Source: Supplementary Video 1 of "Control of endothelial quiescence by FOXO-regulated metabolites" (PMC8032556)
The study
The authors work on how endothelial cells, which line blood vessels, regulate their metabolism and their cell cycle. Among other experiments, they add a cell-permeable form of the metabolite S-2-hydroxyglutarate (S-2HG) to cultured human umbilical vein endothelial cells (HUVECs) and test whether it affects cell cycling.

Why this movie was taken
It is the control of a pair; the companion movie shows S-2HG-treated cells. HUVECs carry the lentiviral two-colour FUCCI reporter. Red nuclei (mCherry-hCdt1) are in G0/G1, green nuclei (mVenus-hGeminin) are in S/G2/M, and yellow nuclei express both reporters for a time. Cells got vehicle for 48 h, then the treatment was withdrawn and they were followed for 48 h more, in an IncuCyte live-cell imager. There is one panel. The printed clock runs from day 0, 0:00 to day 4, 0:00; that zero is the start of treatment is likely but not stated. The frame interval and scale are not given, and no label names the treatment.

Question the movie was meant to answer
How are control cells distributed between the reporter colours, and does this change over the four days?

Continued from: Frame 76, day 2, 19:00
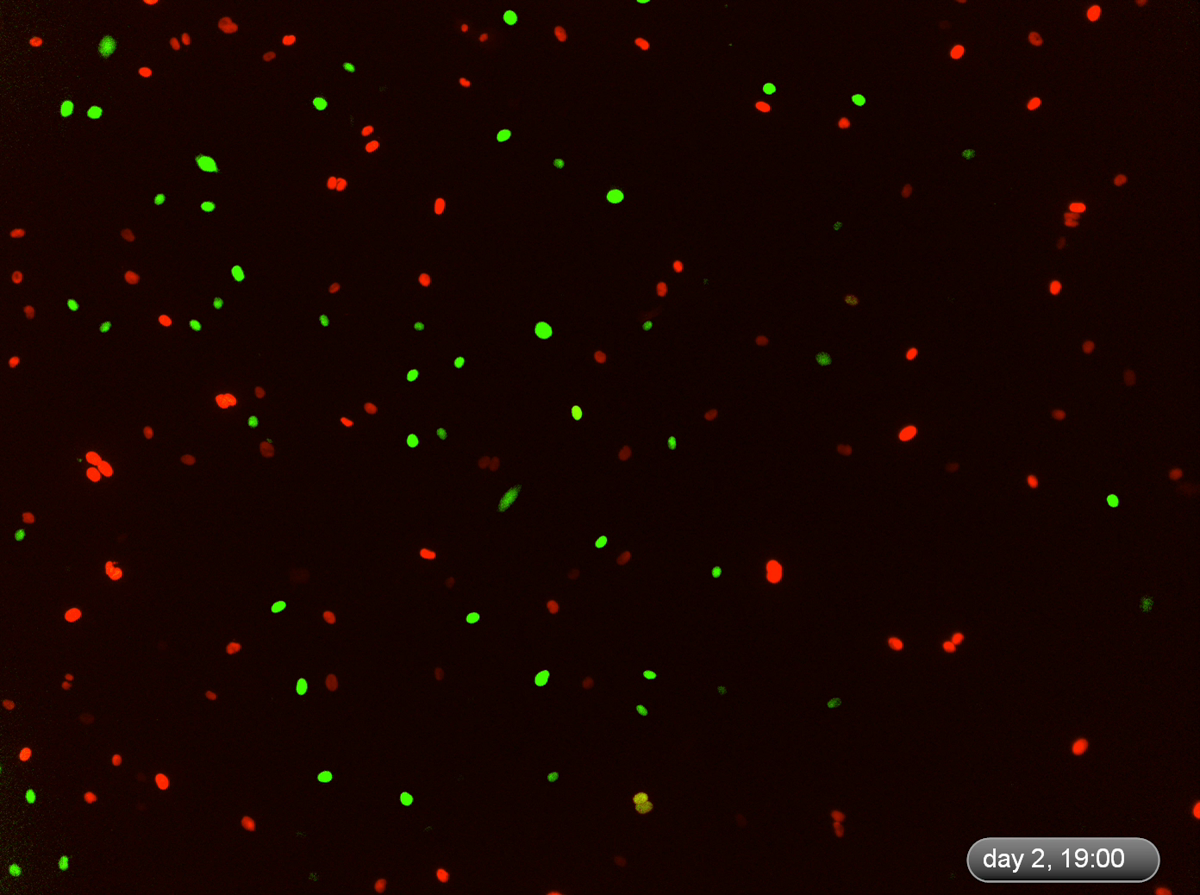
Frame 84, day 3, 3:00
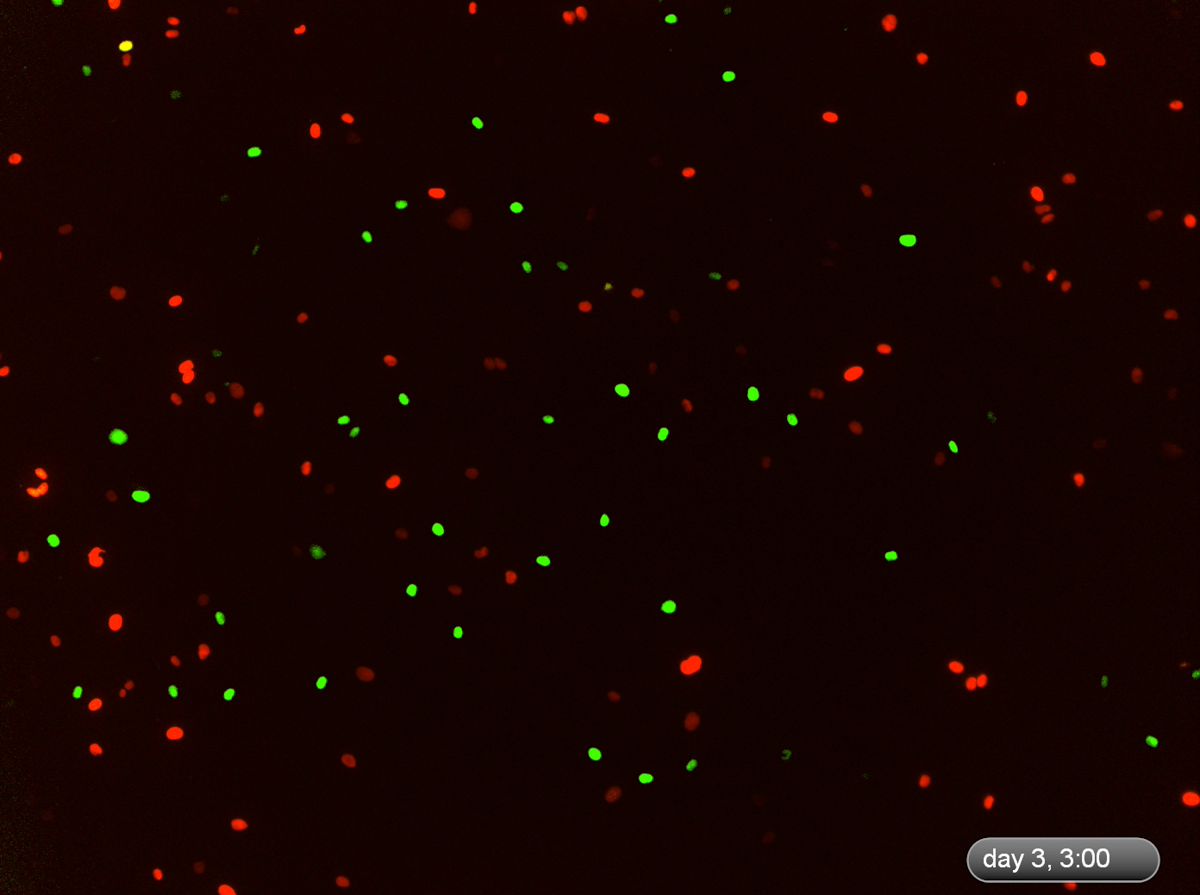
The control culture has stopped gaining S/G2/M cells and now replaces them about as fast as they leave: hGeminin-only nuclei stay at roughly a third, slightly below the previous peak. A new lower-left group emerges faintly around 23:00 and is bright by 3:00, while the spindle-shaped cell loses its signal by 20:00. One central nucleus swells into a large body at 23:00 and is gone an hour later, fitting mitosis, with no hCdt1 daughters. At right an hCdt1-only cell swells at 1:00 and is a pair by 2:00. This plateau has outlasted the pre-wash waves, so fresh medium becomes a better explanation, still without proof.

The bottom-centre double-positive nuclei dim and move apart at 1:00; one keeps only hCdt1 by 2:00 and the other by 3:00. As a third such case, they fit APC/C-Cdh1 returning without visible division better than slow entry into S phase, and their separation shows two cells, not one binucleate cell.

At the left edge, three touching hCdt1 bodies clump and then become curved fragments with mixed signal. They may be a dying or multinucleate cell, so this mixed signal should not be read as G1-to-S transition.

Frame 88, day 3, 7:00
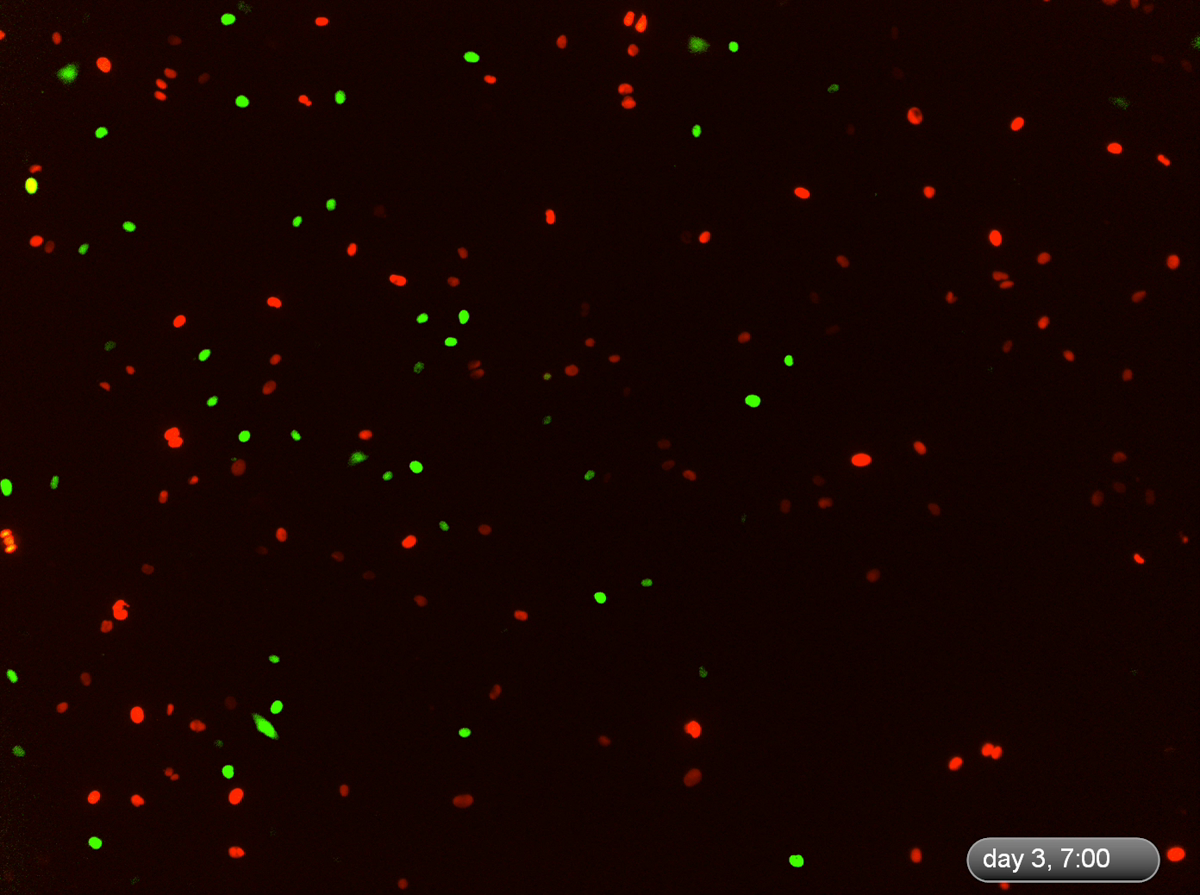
The control culture is spending its large S/G2/M cohort through brisk mitosis faster than it is replaced, so hGeminin-only nuclei slip from about a third to 30%. A central nucleus fills a bright spindle-shaped body at 4:00; at 5:00 two small, faint hCdt1 nuclei lie in its place and move apart by 6:00, so this exit is a completed division. Two left-centre neighbours spread and lose hGeminin by 6:00. One lower-left recruit, first faint around 23:00, is compact at 6:00 and spindle-shaped at 7:00: about eight hours of visible hGeminin, close to published HUVEC S plus G2.

Cells showing only hCdt1 divide too: one in the upper centre, swollen at 3:00, is two nuclei at 4:00, and one at upper left swells at 6:00 and is two by 7:00.

At bottom-centre some hGeminin nuclei go dark by 7:00, but the field also shifts then and carries neighbours out of view, so the sparse right half partly reflects framing.

One upper-left nucleus stays strongly double-positive throughout. The left-edge fragments persist as separate bodies. Most bright hCdt1 cells, including two lobed ones at left, do not change, probably resting or arrested.

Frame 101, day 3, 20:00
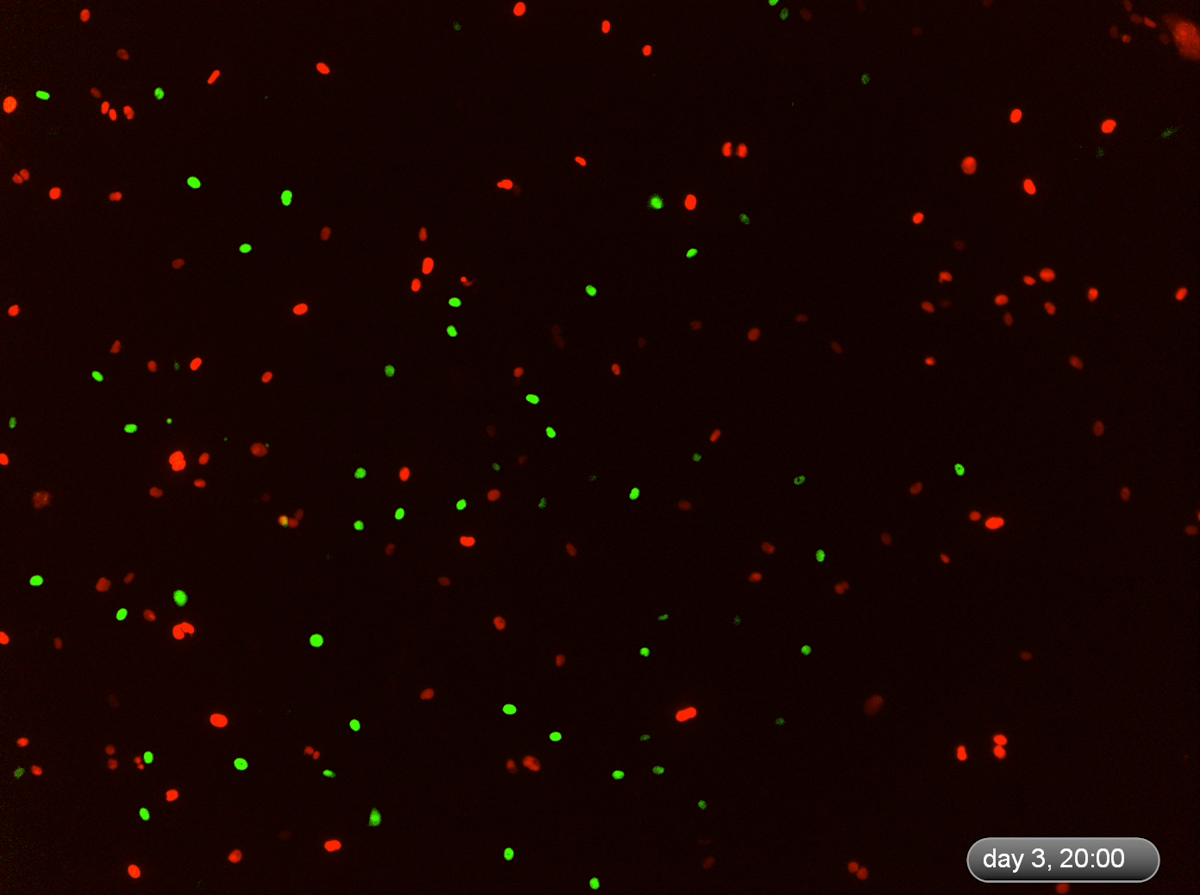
The control culture empties one S/G2/M cohort and then builds another, so hGeminin-only nuclei dip to about a quarter between 9:00 and 12:00 and recover to a third by 20:00. The lower-left spindle-shaped cell is dark by 8:00, and most of its hGeminin-bright neighbours follow within hours, fitting mitotic exit. From 14:00, faint nuclei multiply and brighten at lower left and bottom-centre, and reach right of centre, which had been sparse. Cycling thus persists 44 hours after the wash, so neither contact inhibition nor nutrient depletion has halted it; timing alone cannot credit fresh medium.

The upper-left double-positive nucleus keeps both reporters until 13:00, fills its cell body at 14:00, is a condensed hCdt1 body in a haze at 15:00 and a close hCdt1 pair at 16:00. It probably divided despite residual hCdt1, unlike the three cases that lost hGeminin without visible division. An hCdt1-only cell right of centre swells at 9:00 and is two nuclei at 10:00.

Death also occurs: an hGeminin cell near the top edge, diffuse at 8:00, is a shrunken body among fragments from 9:00 to 11:00. The left-edge fragments pass out of view by 9:00, so their fate is unknown. The two lobed hCdt1 cells persist, supporting long-term arrest.

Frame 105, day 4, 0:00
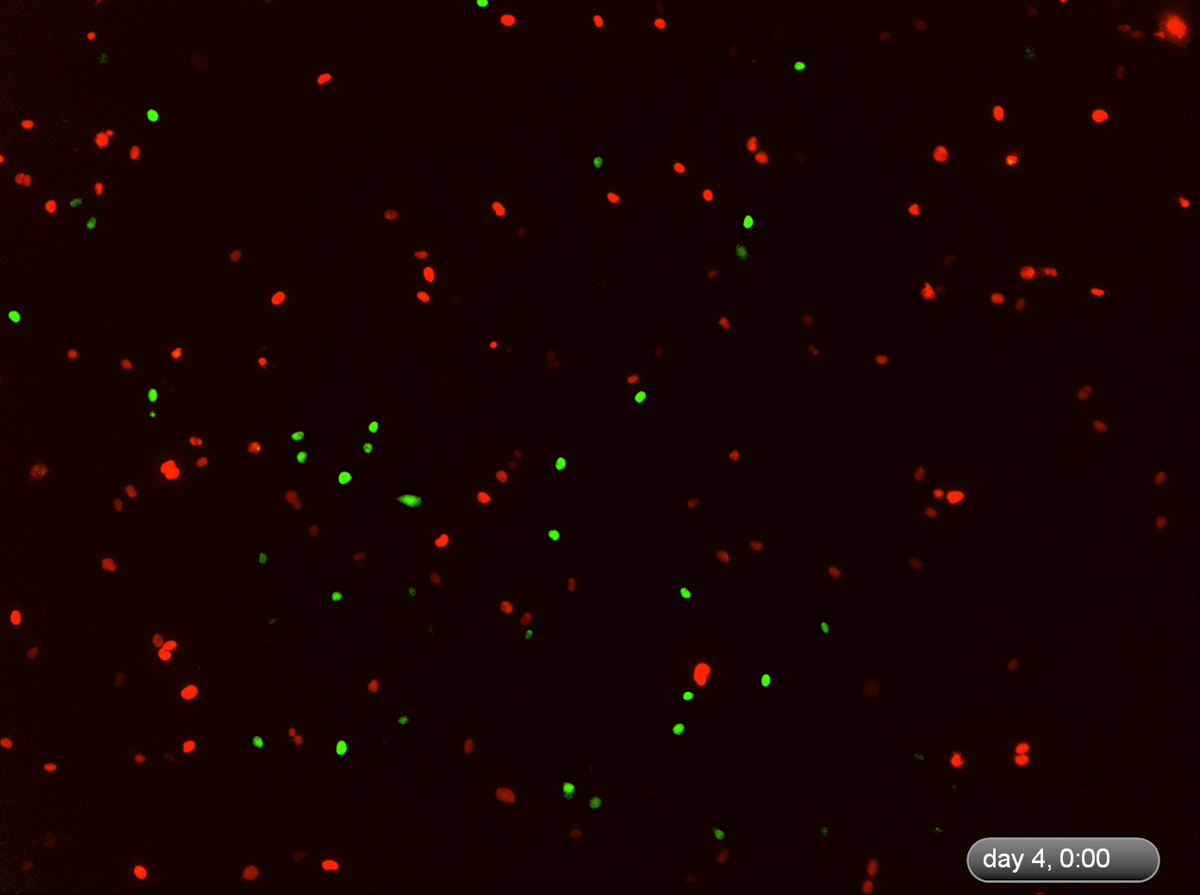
The control culture ends the movie still cycling, with exit from S/G2/M outpacing entry: hGeminin-only nuclei fall from a third to about a quarter. The lower-left cohort empties fastest. Two large bright nuclei there disappear within an hour, and two others spread into dim bodies by 21:00 and are gone by 22:00, fitting mitosis. At left-centre a compact nucleus at 23:00 becomes spindle-shaped by 0:00, while four neighbouring recruits go from faint to bright over two to three hours. An hCdt1-only cell above the centre swells to fill its body at 21:00 and is two small hCdt1 nuclei from 22:00, another division without visible hGeminin.

The left-centre nucleus that looked double-positive resolves by 21:00 into a faint hGeminin nucleus beside hCdt1 ones, so it was probably overlap rather than G1-to-S transition. The lobed hCdt1 cells persist.

Over four days, hCdt1-only nuclei stay the majority and double-positives rare, while hGeminin fluctuates, running mostly higher from half a day after the wash than before. Visible nuclei have risen from about 110 to 160, consistent with net proliferation. Fresh medium may explain the later rise; unlabelled cells keep these proportions approximate.

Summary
HUVECs report their cycle position by degrading two nuclear reporters: hCdt1 builds up in G0/G1 and hGeminin in S/G2/M, until APC/C destroys it at mitosis. The control cells kept cycling for four days, in loose, partly local waves, and visible nuclei rose from about 110 to 160. hGeminin-only nuclei began at 18% of those visible, peaked at 26% at day 0, 7:00, fell to 4% by 15:00, then mostly held at 14–20%, with about 14% at the wash (day 2, 0:00). They stayed near 20% for ten hours afterwards, then jumped to a third by day 2, 15:00 and 36–39% by 19:00. A dip to a quarter around day 3, 9:00–12:00 was followed by recovery to a third and about a quarter at the end.

Recruits typically brightened over two to three hours; later many swelled or filled the cell body, then lost hGeminin within about an hour. Where the mother still held hCdt1, two hCdt1 daughters often followed; where it held none, the site usually went dark. Many hCdt1 nuclei stayed unchanged, resting or in a long G1.

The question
Control cells are mainly hCdt1-only throughout, with a fluctuating hGeminin-only minority and rare double-positives. The distribution changes: from about half a day after the wash hGeminin-only nuclei run mostly higher than before, as day 2, 19:00 shows beside day 1, 7:00 and day 2, 0:00. The movie answers clearly for the overall distribution, but only partly for the size and cause of the change. It is one drifting field, and unlabelled cells are invisible. The 11–13 hour delay suits resting cells stimulated by fresh medium, but spontaneous waves or recovery from vehicle could contribute. In the companion movie hGeminin-only nuclei fall to about 2% before the wash and recover to over 20% on day 3, so these control waves are the background to that recovery.

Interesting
First, the reporters are probably expressed unequally. Many hGeminin nuclei arise from nothing visible and return to nothing at mitosis, while at least a dozen hCdt1-only cells swell and become two hCdt1 nuclei. These look like cells with usable signal from only one reporter, so colour misstates phase in part of the culture, and hCdt1-only overstates G0/G1. Confidence is fairly high for the divisions, moderate for the cause; add a constitutive nuclear label, pulse with EdU, and compare clones.

Second, residual hCdt1 does not block mitosis: several cells carrying both reporters divided (lower left, day 0; upper right and upper-left edge, day 1), and one upper-left cell on day 3 probably did. Three other double-positive pairs or lobed bodies lost hGeminin over hours, kept hCdt1 and showed no division (left edge, day 1 to 2; left-centre, day 2; bottom-centre, day 2 to 3). They may have reactivated APC/C-Cdh1 and skipped mitosis. Confidence is low to moderate; follow such cells with a DNA and membrane label, then stain for p21.

Third, neighbours often turn hGeminin on and off together, as in the trios of day 1, whose windows of about five to eight hours are close to the 7.6 hours of S plus G2 reported in HUVECs (PMC11564245). They could be related cells inheriting cycle timing, or cells sharing local density or signals; lineage tracking and mixing differently labelled cells would separate these.

